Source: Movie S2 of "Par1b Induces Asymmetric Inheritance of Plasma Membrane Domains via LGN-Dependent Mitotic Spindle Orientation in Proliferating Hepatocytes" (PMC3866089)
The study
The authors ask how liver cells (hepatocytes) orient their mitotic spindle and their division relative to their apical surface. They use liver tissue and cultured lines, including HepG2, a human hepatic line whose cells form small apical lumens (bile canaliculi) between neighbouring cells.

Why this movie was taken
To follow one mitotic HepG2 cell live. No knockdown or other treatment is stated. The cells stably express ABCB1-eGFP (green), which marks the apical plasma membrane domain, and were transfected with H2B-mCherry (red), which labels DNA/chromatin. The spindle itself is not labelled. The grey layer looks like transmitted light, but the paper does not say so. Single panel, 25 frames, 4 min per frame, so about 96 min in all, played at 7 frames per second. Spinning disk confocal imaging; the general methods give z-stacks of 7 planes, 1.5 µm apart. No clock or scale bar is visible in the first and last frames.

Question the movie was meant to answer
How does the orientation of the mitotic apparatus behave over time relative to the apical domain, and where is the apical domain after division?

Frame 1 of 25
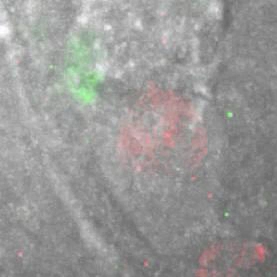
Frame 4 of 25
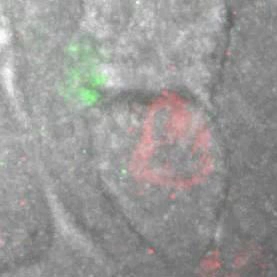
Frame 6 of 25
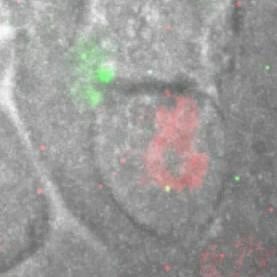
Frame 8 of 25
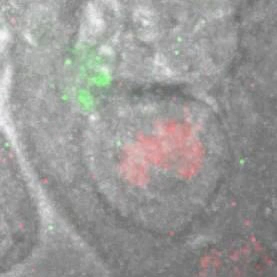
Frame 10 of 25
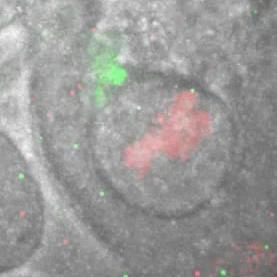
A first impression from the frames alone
The final division axis resembles the cell's long axis before rounding, so it may follow shape memory rather than an apical cue. Seen: in frames 1-6 the cell is elongated, running from the arched border toward a tapered or oval far end. By frames 12-13 it is nearly round. In frames 15-18 the chromatids separate from the arched border toward the far cortex, by eye close to that earlier long axis, although the metaphase axis had pointed elsewhere at frames 10-12. Known: in other animal cells and epithelia, retained adhesions or NuMA/Mud at tricellular junctions can pass interphase shape to the mitotic spindle. Inference: the turn at frame 13 may return the spindle to a remembered shape axis. The apical corner and this axis lie on the same side of the cell, so this one cell cannot separate the two cues. The early outline is faint, so the match is approximate.

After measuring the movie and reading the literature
Liver cells may divide along their earlier shape
One filmed human liver-line cell, and seven chosen from two companion movies, split roughly along the direction in which they were stretched beforehand; in three of the eight the bile-facing side lay elsewhere, but what steers the split was not tested.

A mitotic liver cell could take its division direction from its bile-facing membrane, as this paper argues, or from the shape it had before rounding. No test here can show cause: nothing was perturbed, the views are 2D, and the authors' own knockdowns of Par1b and LGN favour an apical cue.

In Movie S2 (one cell) the outline is modestly elongated at 112-114 deg in frames 1-3, ratio about 1.25, and has mostly lost this by frame 4. The metaphase spindle points to 123-141 deg in frames 9-12, swings to 100 at frame 13, and chromatids part at 96-104 deg. Allowing for about 10 deg of tissue tilt, the match to frames 1-3 is within about 6 deg, to frames 4-7 only 5-18. The metaphase cell was mildly oval along about 140 deg, and the chromatids did not follow that. The turn takes the spindle from near the lumen direction to about 20 deg off it. Figure S2E plots this while the text calls the axis stable. Early shape and lumen direction differ here by about 9 deg, so this cell cannot decide.

Companion movies say more. Counting Movie S2, 8 of 8 chosen HepG2 cells divided within 20 deg of the hand-traced long axis. In 5 both cues agree, which is uninformative. In 3 the lumen sits on the flank; 3 of 3 divided nearer the long axis (20, 3, 12 deg) than the lumen (73, 46, 73 deg). Automatic tracing keeps that order in every frame tried (4-31 against 33-82 deg), though one cell is close in two frames (28-31 against 42-45), and two cells with agreeing cues fit the lumen direction as well or better. One informative cell was traced best when already in mitosis, one kept a tail, one was rounded for about 18 h. Current shape or attachment, rather than memory, may therefore be what counts.

The authors measured angles only to the apical axis. Figure 4 shows two Movie S3 cells and the Movie S5 cell without any shape axis. Shape-guided division through LGN is known in HeLa (PMC7521479), and late shape predicts better than interphase shape (PMC12193269). What is left as new is the comparison with lumen direction in HepG2, in three informative cells; later hepatic papers may be missing from the search.

Conclusion: shape or attachment probably contributes in these cells (about 70%); true memory is less likely (about 25%); Movie S2 alone is weak evidence. Blinded re-scoring would be informative.

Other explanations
1. Apicolateral LGN cue (the paper's model), about 45% as main cue in the Movie S2 cell; it can act together with shape. For: fixed-cell angle bias, LGN location, Par1b knockdown raising the mean angle from about 33 to 47 deg and LGN knockdown from about 35 to 44-53 deg (means read from plots); in Movie S2 one chromatid set ends against the border beside ABCB1. Against: the final axis is about 20 deg off the lumen while the metaphase axis was 0-11 deg off; 3 of 3 divergent S3 cells divide 46-73 deg from it. The apicolateral target is broad, so about 20 deg off is still compatible.
2. Concurrent metaphase shape, or surviving tails and contacts. In Movie S2 about 10%: frames 10-12 spindle (129-141) lies near the outline axis (142-149), but chromatids then part about 40 deg from the frame 13-15 outline. In S3 cells C and D it cannot be separated from memory.
3. Tissue rotation mimicking the turn, about 5% as a full explanation: surroundings tilt about 10 deg over frames 8-12, while the spindle turns about 32 deg between frames 12 and 13, when registration shows 0 to -3 deg.
4. Spindle tilt in z projected to 2D, about 15%: the plate widens at frame 13 (ratio 4.1 to 2.4); also fits early separation. No z information.
5. Chance agreement in Movie S2 alone, about 13%.
6. Selection or tracing bias for the S3 cells: reduced, not removed, by automatic tracing.

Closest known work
Nearest opened: PMC7521479 (passages): rounded HeLa cells turn spindles toward the interphase long axis through LGN and chromatin signals; in its model a strong external cue overrides this. Same behaviour; not hepatic, no lumen.
PMC12193269 (opened, passages): the long prometaphase axis predicts the spindle better than the interphase axis in HeLa and NIH/3T3. Fits the caveat that late, not interphase, shape may be the cue here.
PMC13215057 (opened, passages): Can 10 hepatic cells, spindle measured against the bile canaliculus, E-cadherin/NuMA/ARHGEF17; premitotic shape not tested in the passages.
Abstract only: PMC4910015 (adhesion geometry to Galphai-LGN-NuMA), PMC6381790 (tricellular-junction shape, Xenopus), PMC5216124 (E-cadherin/LGN), PMC8691831 (geometry and polarity cooperate, ascidian).
Left as new: only the comparison of premitotic long axis with lumen direction in HepG2, in 8 cells, 3 of them informative. Two searches aimed at Müsch-laboratory papers on hepatic versus columnar division did not return them, so later work there may already contain it.

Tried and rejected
Movie S2 as a stand-alone test: cues only about 9 deg apart. Drift as cause of the turn: too small at frames 12-13. Complete rounding by frame 12: ratio still about 1.17. Movies S4 and S9: outlines not traceable. S3 cell H divides along its vertical shape but has no identifiable lumen and was left out; region I showed no usable division. Frame 17 outline trace unstable (resultant 0.36), not used. Automatic traces in S3 cut off thin tails of A, B and F, so their ratios are too low.

